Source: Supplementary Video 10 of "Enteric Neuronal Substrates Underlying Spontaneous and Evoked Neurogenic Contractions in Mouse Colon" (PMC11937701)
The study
The authors image calcium in myenteric neurons of whole mouse colon ex vivo, without paralysing drugs, while tracking tissue movement during spontaneous and evoked contractions.

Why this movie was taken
To compare cholinergic neurons of different molecular identity in the middle colon of a ChAT-GCaMP6f mouse. Cholinergic neurons express the calcium sensor GCaMP6f (grey, brighter when calcium rises). The tissue was stained for somatostatin (Sst) after imaging. The brown box holds two Sst+ neurons; the green box holds two other cholinergic neurons. Small coloured squares below the image are not explained. The distal colon was stimulated; by the methods, mucosal stimulation is five brush strokes over 5 s, starting 30 s into a 2-min recording. Oral is left, anal right. The movie is motion-stabilised, so the picture may shift within the black surround. 20x objective, recorded at 20 frames/s; printed clock 0.80 to 120.30 s. No scale bar.

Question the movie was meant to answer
Do the boxed neurons change in calcium around the evoked contraction, and how do the two boxes compare in timing and strength?

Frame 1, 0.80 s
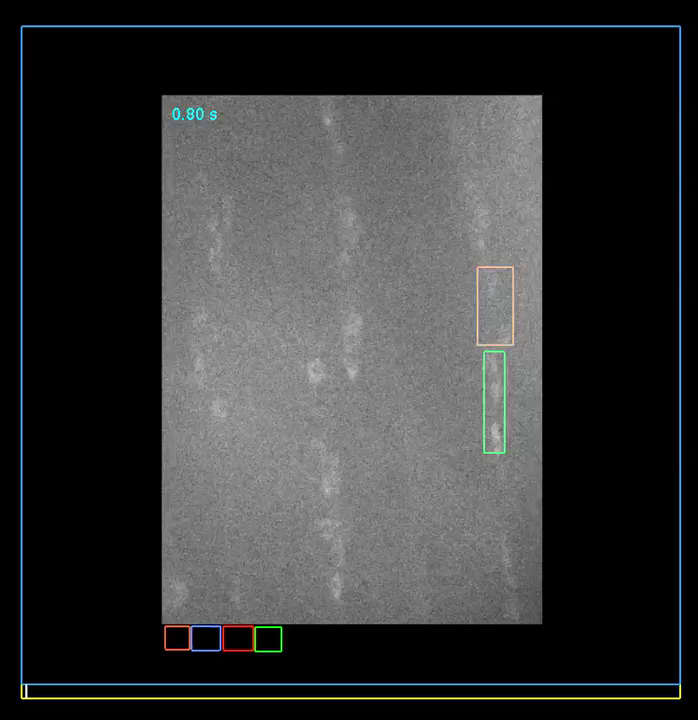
These are cholinergic neurons of the myenteric plexus, the nerve network between the circular and longitudinal muscle of the colon. Their ganglia form three broken rows running around the gut's circumference, perpendicular to the oral–anal axis, as is typical of mouse colon. In such circuits, sensory neurons detect mucosal touch or stretch and interneurons relay the activity orally and anally. Cholinergic motor neurons then release acetylcholine to contract the muscle, while inhibitory motor neurons relax it. Sst+ myenteric neurons are generally regarded as interneurons; the other boxed pair could be interneurons or motor neurons. Firing opens voltage-gated calcium channels, so GCaMP6f reports spiking indirectly and more slowly than the spikes themselves. Stimulating the distal colon will test whether a signal travelling orally recruits both pairs, and in what order.

For now the circuit appears quiet. Somata are only slightly brighter than the surrounding tissue, consistent with low resting calcium, and no ganglion stands out as strongly active. The Sst+ pair is barely visible, while the other pair, next to it in the same anal-side row, is a little clearer, especially the cell at its far end. That difference may reflect sensor expression or focus rather than activity. One frame cannot exclude sparse firing, but it precedes the stimulus expected near 30 s.

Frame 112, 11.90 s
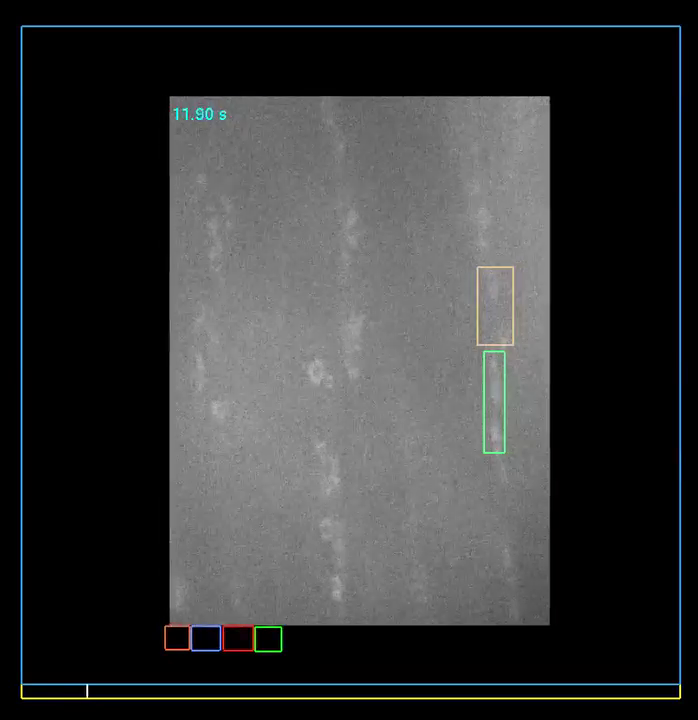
The circuit stays mostly at rest through this pre-stimulus stretch, with no wave of activity crossing the three rows of ganglia. The exception is the far-end cell of the other cholinergic pair, which flickers: it brightens for about a second near 8.5 s, then falls by 11.90 s to roughly two-thirds of its opening level. Its boxed partner stays steady, which favours sparse spontaneous firing that pauses here over a shared focus shift. In earlier mouse colon recordings, some cholinergic neurons also showed ongoing calcium transients between motor complexes (PMC4639702). The Sst+ neurons remain barely above background. A large neuron beside the middle row shows a bright rim around a dark centre, as expected when GCaMP6f fills the cytoplasm but is largely excluded from the nucleus.

The gut wall is not completely still. The tissue trembles irregularly along both axes, typically by about a tenth of the large neuron's diameter, and reverses within fractions of a second without net drift. The rows keep their length and spacing to within about 0.5%, so this is not a contraction. Weak muscle activity or passive pull from neighbouring gut could cause it, and no neuronal burst accompanies it.

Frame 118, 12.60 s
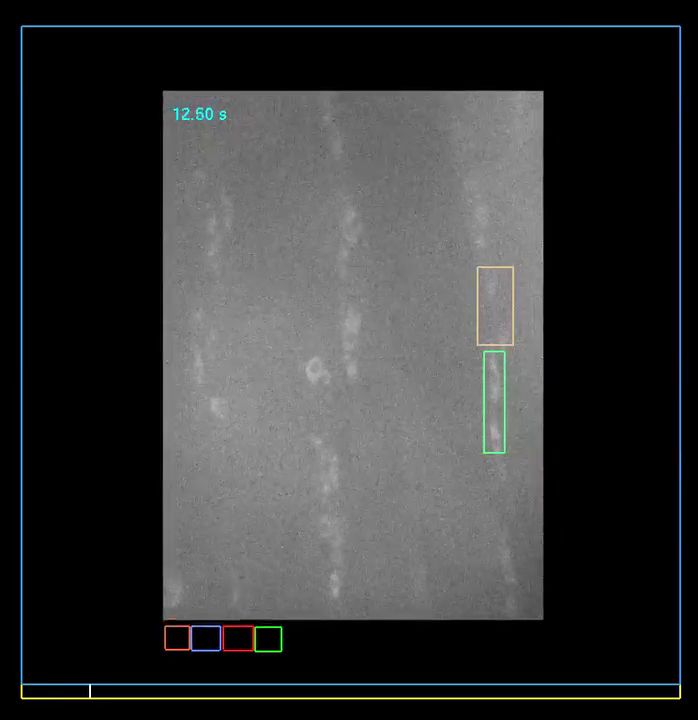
The gut wall makes a quick, small movement while its cholinergic neurons stay at rest. At 11.90 s the tissue sits displaced orally by about a fifth of the large neuron's diameter; it returns anally by 12.20 s and shifts around the circumference by 12.60 s. Excursions nearly as large occurred at about 2, 6 and 7 s, so this belongs to the wall's continuing tremble rather than being a separate event. The rows keep their length, which means the tissue is displaced rather than locally shortened. A weak muscle twitch or tug from neighbouring gut probably caused it. Spontaneous muscle-driven ripples are known in mouse colon, but these frames cannot identify the source.

No calcium rise accompanies the movement in either boxed pair. The Sst+ neurons remain barely visible. The far-end cell of the other pair stays at its low level while its outline becomes slightly crisper, and the large neuron changes little. This displacement is therefore not coupled to a visible burst of cholinergic firing.

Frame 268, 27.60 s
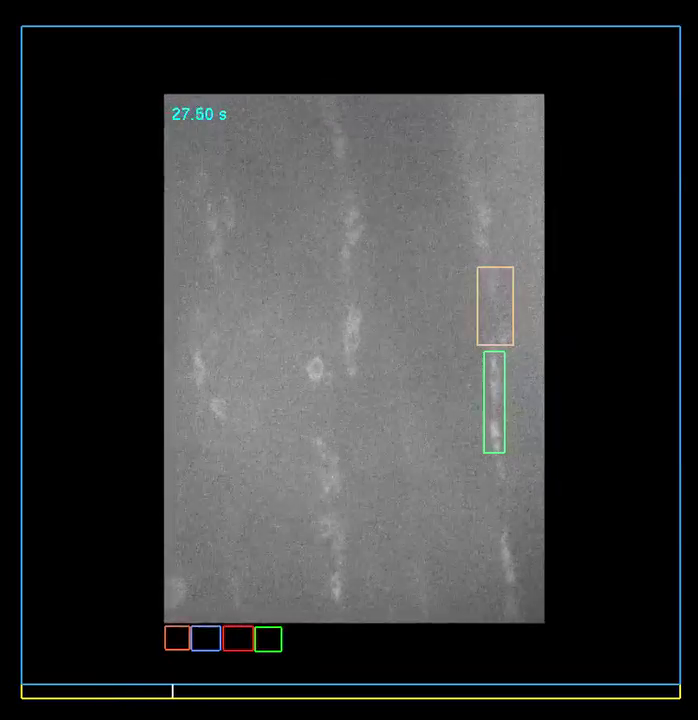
The circuit remains mostly at rest up to just before the expected stimulus, but several cells show what is probably sparse spontaneous firing, each at its own time. The large neuron brightens briefly at about 14 s, when a small soma in the near half of the middle row flashes too. In the other cholinergic pair, the far-end cell builds from about 19 s to a clear peak near 21.3 s, roughly double its level at 12.60 s, and then falls. Its partner stays flat through that peak and brightens separately at about 26–27 s, together with the elongated oral-side soma. A small elongated structure at the far end of the oral-side row brightens at about 25 s, and an elongated cell or cluster further along the anal-side row is somewhat brighter by 27.60 s. Because neighbours stay steady during each event, brief local calcium rises explain them better than focus. The 26–27 s coincidence between two rows could reflect shared input, but it is a single event.

The Sst+ pair stays near background. The wall keeps up only small back-and-forth shifts and the rows hold their length, so this scattered activity has not recruited the network into a visible contraction.

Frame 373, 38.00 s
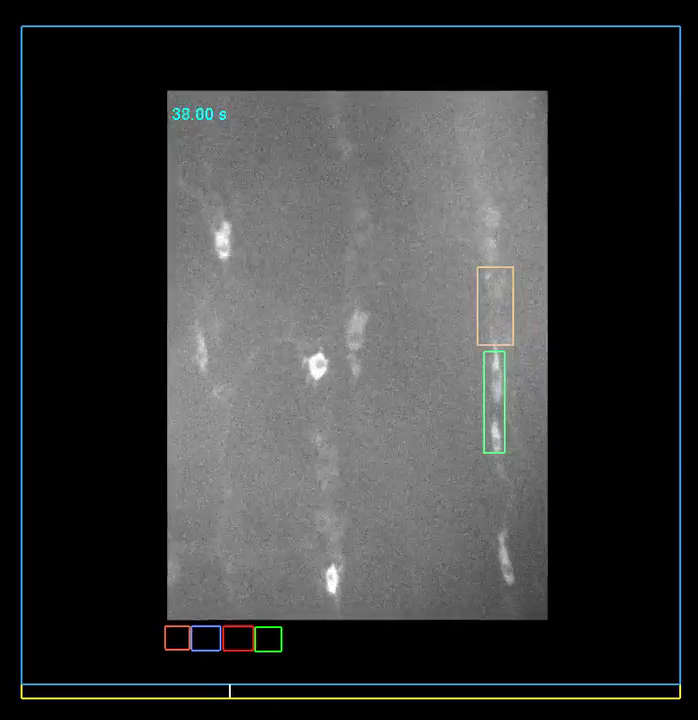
The circuit has switched from rest to a strong, selective response, and the wall has just begun to shorten. A prelude appears at about 35.6 s, when the large neuron, the elongated oral-side soma and, weakly, the other cholinergic pair brighten and settle again. The main burst starts at 36.8–37.4 s in the large neuron and a soma at the far end of the middle row, joined by 37.4 s by an oral-side soma and the elongated cell beyond the other pair. By 38.00 s the large neuron shines intensely, with short processes visible around its soma. Many neighbours stay dim, so focus alone cannot explain this; a subset of cholinergic neurons is probably firing in bursts. The other pair brightens modestly, while the Sst+ pair shows no definite rise.

No brushing is visible, but the field dims slightly from about 28.5 to 35 s and the tissue twists by about 2° between 30 and 37.4 s, perhaps from handling or longitudinal pull. If brushing ran from 30 to 35 s, the burst follows its end by about 2 s. In another distal-brush recording from this study the burst comes later still, around 44 s, so a delay of seconds is not unusual; slow synaptic build-up or a contraction approaching from elsewhere could produce it.

The middle row shortens around the circumference by about 2% by 38.00 s, starting near 37.4 s. Neuronal calcium therefore leads by no more than about half a second. A soma in the oral-side row had brightened weakly around 33–34 s and faded before this burst.

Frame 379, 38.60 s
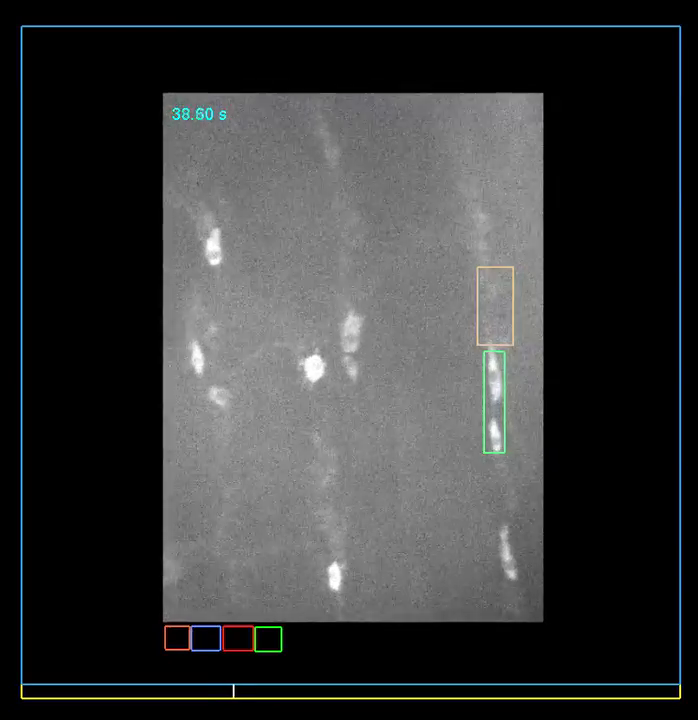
Calcium activity is now spreading to more cholinergic neurons while the gut wall contracts. Within 0.6 s an elongated soma in the oral-side row brightens sharply, and a rounder neighbour beyond it emerges from background. Somata beside the large neuron also brighten, while the early responders stay bright. Such staggered recruitment would fit shared excitatory drive reaching neurons with different thresholds or inputs, though no clear wave direction is visible. The large neuron's dark nucleus fades into its glow, probably from bright surrounding cytoplasm, now at the display's limit, or a focus shift.

Both cells of the other cholinergic pair now rise clearly, passing half their peak at about 38.3 s and climbing further by 38.60 s, roughly 0.6 s after the large neuron. The Sst+ pair stays near background, but slight blurring and tissue shift there could hide a small response.

All three rows shorten together around the circumference by about 2% in this interval, taking the middle row to about 4.5% below its resting length, and the earlier twist unwinds. This is circular-muscle shortening in progress. It is nearly simultaneous with the neuronal burst, whose first cells rose only a fraction of a second before it; pull from neighbouring gut could still contribute.

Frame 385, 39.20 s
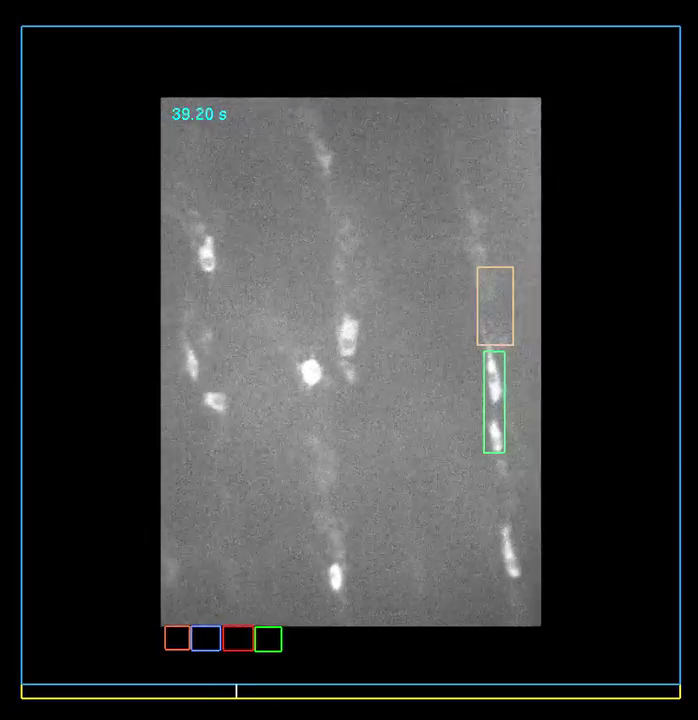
The wall keeps deforming as expected from circular-muscle contraction, while cholinergic neurons keep firing. Between 38.60 and 39.20 s the middle row shortens by a further 1% and the outer rows by nearly 2%, bringing all three to about 5% below rest, and the oral-side and anal-side rows move apart by up to about 1.5%. A muscle-walled tube of nearly constant tissue volume would tend to lengthen as it narrows, so this supports the earlier reading of circular shortening. Some rotation accompanies it, and pull from neighbouring gut could still contribute.

The other cholinergic pair brightens further, both cells together. The rounder neuron in the oral-side row and the larger soma beside the large neuron also rise, while the elongated oral-side soma eases slightly. That mixture argues against a shared focus shift and suggests drive differs between cells. The large neuron remains intensely active. The Sst+ pair still shows no clear rise, so any response there is later or much weaker, although poor focus could hide a small one.

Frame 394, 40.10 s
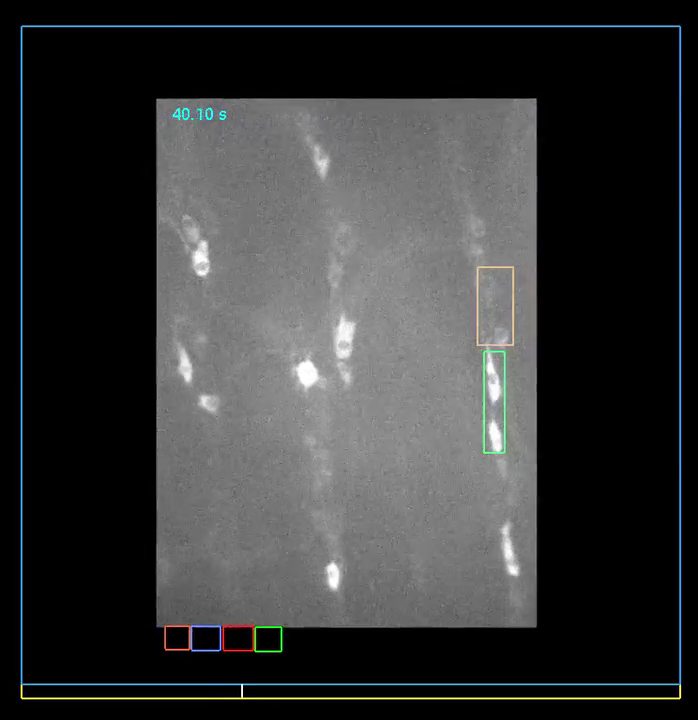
The circular contraction and longitudinal stretch of the wall continue while cholinergic firing persists, and the first hint of signal appears in the Sst+ pair. At 40.10 s a faint rounded soma emerges in the part of the Sst+ pair's region nearest the other cholinergic neurons. Pale, ring-like somata in the middle row sharpen at the same moment, so better focus could reveal this cell without any calcium rise. If real, its response is far weaker than that of the other pair, and follows it by nearly 2 s. The other pair, whose two cells brighten further together, is now near the display's limit.

A soma at the near end of the middle row, opposite the early responder at its far end, rises through half its peak at about 39.8 s, some 2 s after the first cells. This extends the staggered recruitment within one row and suggests that drive or threshold differs between cells.

All three rows shorten together to about 6% below their resting length, and the oral-side and anal-side rows separate by about another 2%. The fastest phase of shortening is over, but it slows evenly rather than pausing, as expected while active circular muscle narrows the gut; pull from neighbouring gut could add to the stretch.

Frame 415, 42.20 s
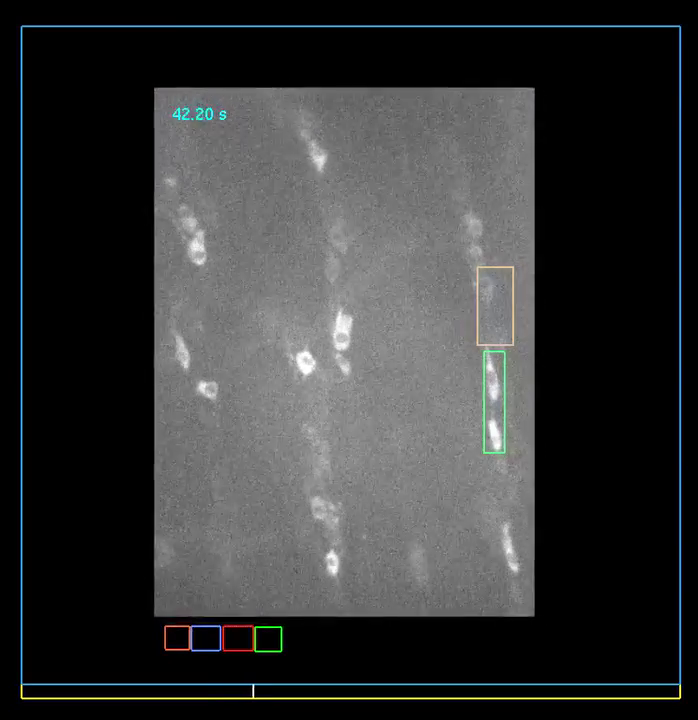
The first burst is easing in several cholinergic neurons while the wall keeps shortening around the circumference. The large neuron dims slightly from about 41.3 s and its dark nucleus reappears; the early responder at the far end of the middle row also fades to a ring. GCaMP6f follows falling calcium within roughly a second, so firing has probably slowed rather than stopped.

In the other cholinergic pair, the cell nearer the Sst+ neurons dims most and its partner stays bright, the first clear divergence between them. Other somata emerge near the far end of the middle row by 41.9 s, through late recruitment or movement into focus.

In the Sst+ pair, the faint soma seen at 40.10 s fades again, but the other one, farther from the cholinergic pair, brightens from about 40.7 s and has roughly doubled its contrast by 42.20 s, just as the other pair eases. A weak, late calcium rise is plausible; somata next to it in the same row brighten too, so better focus could contribute.

All three rows shorten by another 1–2%, to about 8% below rest, so the circular contraction is still growing at a similar pace across the field.

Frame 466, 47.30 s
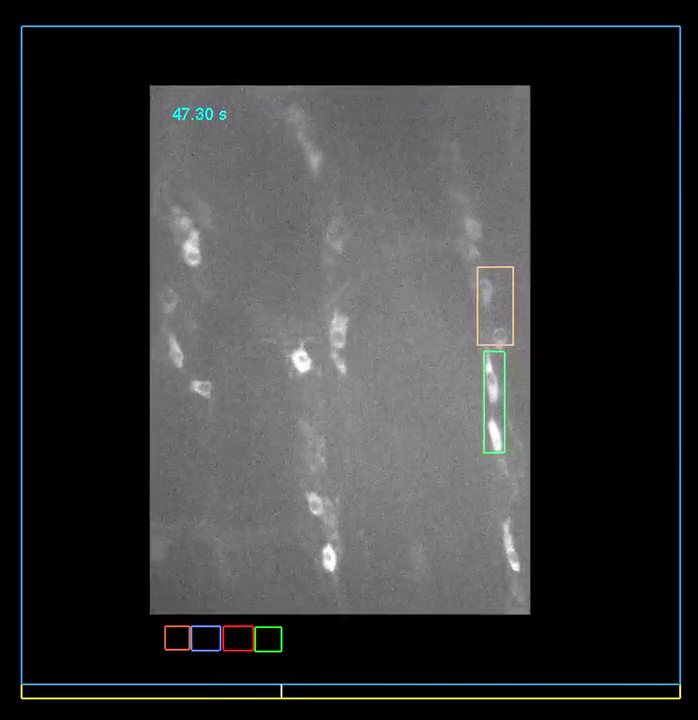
Cholinergic firing is sustained rather than ending: the dip at 42.20 s was brief. From about 43 s the large neuron brightens again, its processes stand out and its nucleus is mostly masked. The early responder at the far end of the middle row also recovers and stays bright, so both cells probably resumed strong firing. In the other cholinergic pair, the cell farther from the Sst+ neurons remains intense while its partner stays somewhat dimmer. Somata at the near end of the middle row, and one beside the large neuron, fade by 47.30 s, so activity is becoming concentrated in fewer cells, although blur contributes.

Both Sst+ somata now probably carry a weak calcium rise. The one farther from the other pair reaches nearly three times its resting contrast by about 43 s and holds near it; the one nearest the pair rises more slowly and is a clear ring from about 45.5 s. Quiet ring-like somata in the middle row brighten by less than half over the same period, so better focus alone is an unlikely explanation. The rise above background is no more than about a quarter of the other pair's, and begins roughly 3 s or more later.

Late in the interval, the middle and anal-side rows separate by about 3% and the middle row shortens by roughly 1%, consistent with continuing contraction or pull from neighbouring gut.

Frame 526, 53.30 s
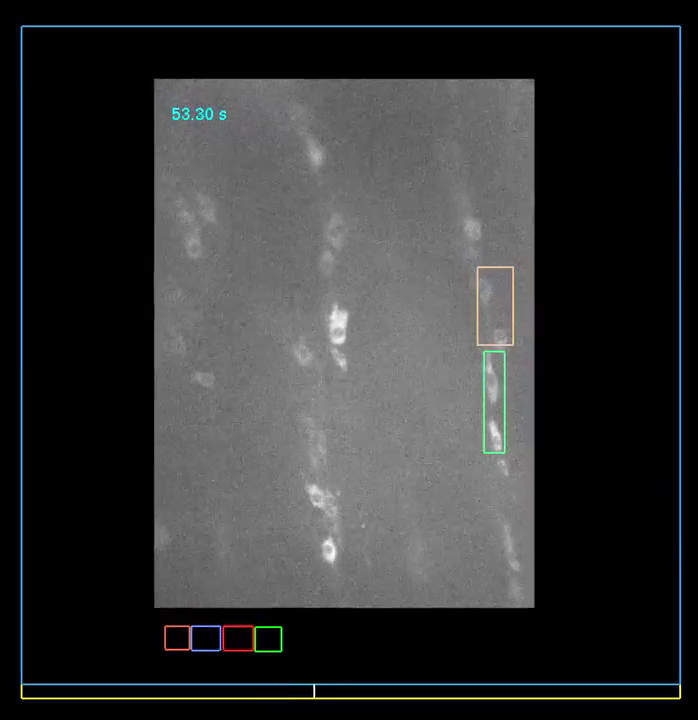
Most active cholinergic neurons shut down almost together late in this interval, while the wall stays fully contracted. At about 51–52 s the large neuron, both cells of the other cholinergic pair, the elongated cell beyond them and all the bright oral-side somata lose half or more of their signal; the early responder follows about a second later. The large neuron is near background by 52.4 s, while the other pair keeps a residual signal and its far-end cell has partly rebrightened by 53.30 s. A network-wide loss of excitatory drive, or inhibition arriving across all three rows, fits this timing better than each cell tiring separately. The shutdown is not complete: the larger soma beside the large neuron brightens by 48.2 s and stays bright and sharp, so focus alone cannot explain its neighbour's loss.

The Sst+ pair holds its weak signal until about 51 s. The cell farther from the other pair then drops abruptly, with the rest of the network, and remains only slightly raised by 53.30 s; its partner eases less. Sharing the shutdown strengthens the case for a real, weak calcium response, although some focus change cannot be excluded.

The middle row shortens by a further 1%, to about 10% below rest. Muscle tone therefore outlasts the peak of firing in these cells; the persisting neurons, others outside the field or slow muscle relaxation may sustain it.

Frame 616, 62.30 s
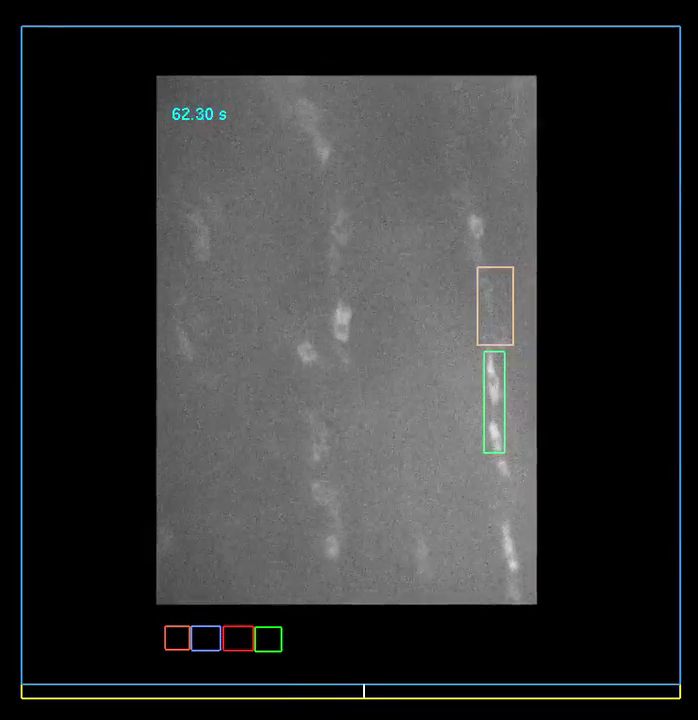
Cholinergic activity is tapering along the middle row but persisting in the anal-side row. Between 53.30 and 62.30 s the early responder at the far end of the middle row, its neighbour and the larger soma beside the large neuron dim over several seconds. That is slower than GCaMP6f decay alone, so firing probably wanes gradually, although growing blur exaggerates the loss. The large neuron partly rebrightens from about 59.3 s while its neighbour declines, so local drive still differs between cells.

Both cells of the other cholinergic pair dip by about 54.5 s, fluctuate and are bright again from 59.3 s, so their earlier drop was not the end of their response. The elongated cell beyond them brightens again from about 60 s. The Sst+ pair does not join this second phase: the cell farther from the other pair is back at background by about 54.5 s, and the nearer one falls by about 57 s to a faint trace. The Sst+ signal thus ends with the main burst.

Shortening peaks at about 11% near 58 s, several seconds after most neurons fell quiet, and has eased by only about 1% at 62.30 s. Residual firing or lingering muscle tone may be sustaining the contraction.

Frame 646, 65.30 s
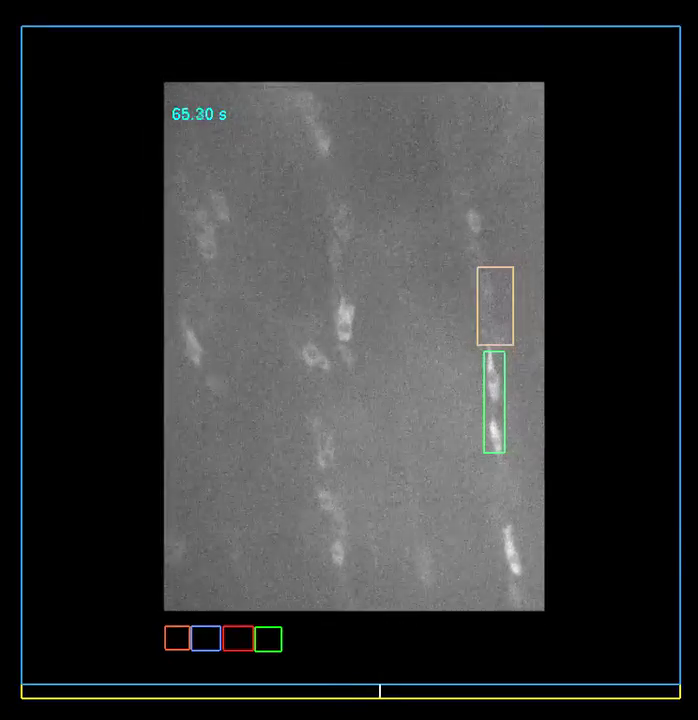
The wall now begins to relax while a subset of cholinergic neurons stays active. Between 62.30 and 65.30 s the middle row lengthens around the circumference by about 4% and the anal-side row by about 2%, while the oral-side and anal-side rows draw 2–3% closer. This reverses the earlier deformation, as expected when circular muscle lengthens, although tilt or pull from neighbouring gut could contribute. If so, continued firing here is not enough to hold tone; waning drive in other motor neurons or inhibitory input to the muscle may explain it, but neither is visible.

Both cells of the other cholinergic pair peak around 62.9 s, then ease slightly but remain clearly active; a small neighbour just beyond them fades. The Sst+ pair stays near background. The elongated oral-side soma is distinctly brighter by 65.30 s, possibly renewed firing. However, ring-like somata nearby and in the middle row sharpen too, so relaxation may partly be restoring focus.

